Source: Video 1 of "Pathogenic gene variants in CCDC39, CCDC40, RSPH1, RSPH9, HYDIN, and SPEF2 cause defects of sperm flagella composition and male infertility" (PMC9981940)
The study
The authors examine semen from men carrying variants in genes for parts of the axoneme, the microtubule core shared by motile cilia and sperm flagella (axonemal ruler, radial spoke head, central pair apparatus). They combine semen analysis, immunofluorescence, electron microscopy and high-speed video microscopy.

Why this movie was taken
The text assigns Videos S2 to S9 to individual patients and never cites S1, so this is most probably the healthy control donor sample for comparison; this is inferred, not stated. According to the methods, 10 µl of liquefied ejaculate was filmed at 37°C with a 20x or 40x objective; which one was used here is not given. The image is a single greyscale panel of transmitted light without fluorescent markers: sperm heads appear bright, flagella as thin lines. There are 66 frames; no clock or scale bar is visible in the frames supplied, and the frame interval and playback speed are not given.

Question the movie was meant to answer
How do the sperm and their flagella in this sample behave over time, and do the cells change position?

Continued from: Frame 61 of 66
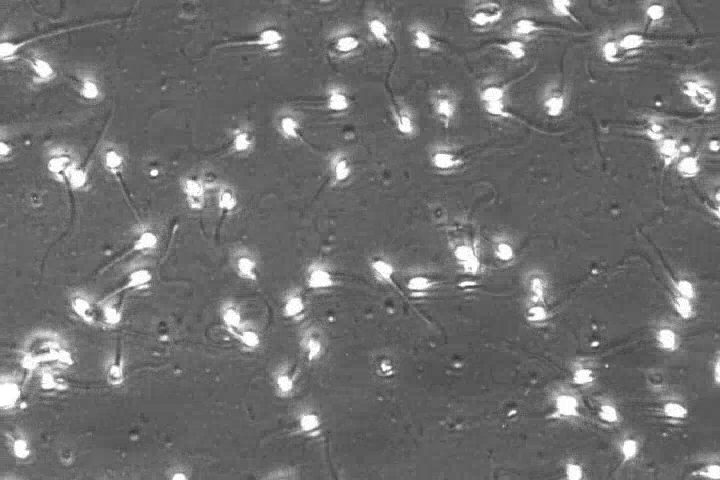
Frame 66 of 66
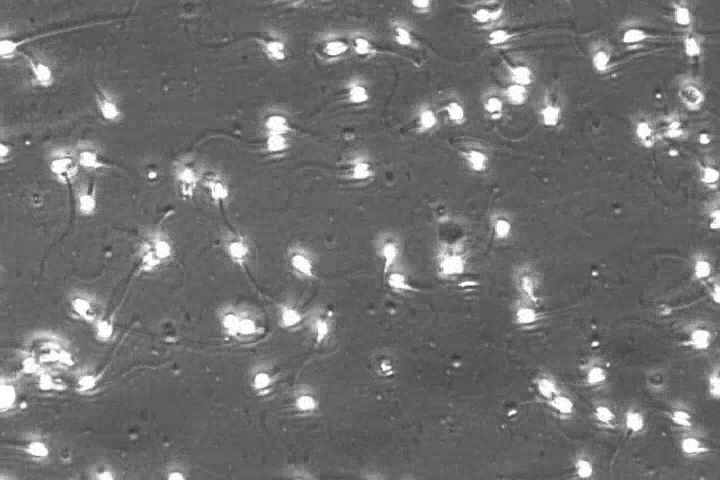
The sperm keep swimming on their own courses to the end. In the centre, a cell whose tail lies to its right turns and swims right as the tail swings round to trail up and left, probably through one-sided dynein bending. Two cells nearby move steadily right with tails trailing, while another swims left. The steady upper-left swimmer keeps gaining rightward until it meets a sperm coming from the opposite side, and the two end stacked side by side with tails pointing opposite ways. Farther to the upper left, a different cell advances right, then turns downward.

Near the left edge, the swimmer that ran into the fixed cell leaves downward, tail trailing. The fixed cell keeps its place and tail curve, so that contact neither held the swimmer nor explains the immobility. The long, straight tail at the upper left margin is also unchanged. At the loop, the lower head swings right by more than its own width, then returns beside the upper one, again favouring a tether.

Overall, many flagella bend actively and many sperm change position, fitting working axonemes and a probable control sample. A minority stay inactive or stuck. Without reliable timing, speed and beat frequency remain unknown, and sampling is too coarse to compare detailed waveforms.

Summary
Each sperm is driven by one flagellum. From other work, dynein motors in the axoneme slide neighbouring microtubule doublets, and anchoring at the base turns sliding into bending. Frame 1 shows only varied tail shapes. By frame 6 many tails have changed curvature and heads have moved while small debris stays in place, so the cells swim under their own power. From frames 9 to 25, sperm progress head-first, turn as their tails swing round, and rock their heads opposite to the tail; by frame 18 a loose dark body is displaced as swimmers crowd it. From frames 28 to 50, neighbours keep separate headings, turns become tighter, and one tail curls almost into a ring at frame 50; its cell has swum on by frame 53. From frames 53 to 66, swimming continues without evident decline. One sperm can be followed from frame 1 to 66, ending about 14 apparent head widths from its start along a path twice as long. Most contacts loosen, as expected from chance collisions. A few cells keep fixed tails throughout. Uneven dynein activity probably explains the turns, with possible torque from the glass; rolling about the long axis, which abruptly redirects mouse sperm (PMC4354980), is an alternative this film cannot exclude. Only frame numbers are available for timing.

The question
Largely answered, apart from rates. Many sperm actively bend their flagella and clearly change position: independent swimming is visible from frame 6, steady progression in frames 9, 57 and 61, and turning in frames 18, 36, 47 and 66. Headings differ between neighbours, so flow cannot explain the movement. Over eight-frame stretches from frame 4 on, somewhat more than half of the trackable bright heads (53-64%) shift by over 1.4 head widths, and 13-23% stay nearly in place. This is a rough guide, not a motility score, because bright debris and clumped cells count among the still ones and fast cells are lost at collisions. Two cells that gained little over a few frames (frames 21 and 36) do progress when followed longer, so these were pauses or slow swimming. The fixed cell near the left edge keeps its place and tail curve from frame 1 to 66. Speed and beat frequency cannot be given, because timing and scale are missing, and waves were not traced from base to tip. Of five other films of the study (Videos 2, 3, 5, 6 and 9), four show almost no change between frames and in Video 6 much of the motion is whole-field drift. The behaviour therefore fits a control donor but does not prove it.

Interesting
1. A looped flagellum persists beside paired heads from frame 1 to 66, partly hidden near frames 63 to 65, despite heads shifting around it. In frames 54 to 56 the ring leads back to the upper head while the other cell's tail runs straight beneath it, so it probably belongs to the upper cell, with a beating neighbour tethered to it. It could be a coiled tail, perhaps from osmotic stress, since hypo-osmotic medium curls human sperm tails (PMC3914492), or a structural defect. Confidence in persistence is high; in ownership, moderate; in cause, low. Test with membrane and tubulin labelling, focal stacks and osmolarity controls.

2. A flagellum curls almost into a ring at frame 50, and its cell swims on by frame 53. This could reflect brief, strongly one-sided dynein activity, perhaps calcium-regulated; in ascidian sperm, calcium acting through the dynein-associated sensor calaxin controls such asymmetry (PMC10061002). Confidence is moderate for active bending, low for calcium. Test with high-speed imaging, a calcium indicator and CatSper inhibition.

3. Most contacts dissolve, yet a bright group at the lower left edge is present in frames 1, 18, 32, 50 and 66, and a long wavy flagellum leading out of it keeps nearly the same shape from frame 1 to 66. The group could be agglutination, trapped or dead sperm, or other material that collects cells. Confidence that a group and at least one inactive tail persist is high; that all the same cells remain is low. Test with viability and leukocyte stains, an antisperm-antibody assay and single-cell tracking.

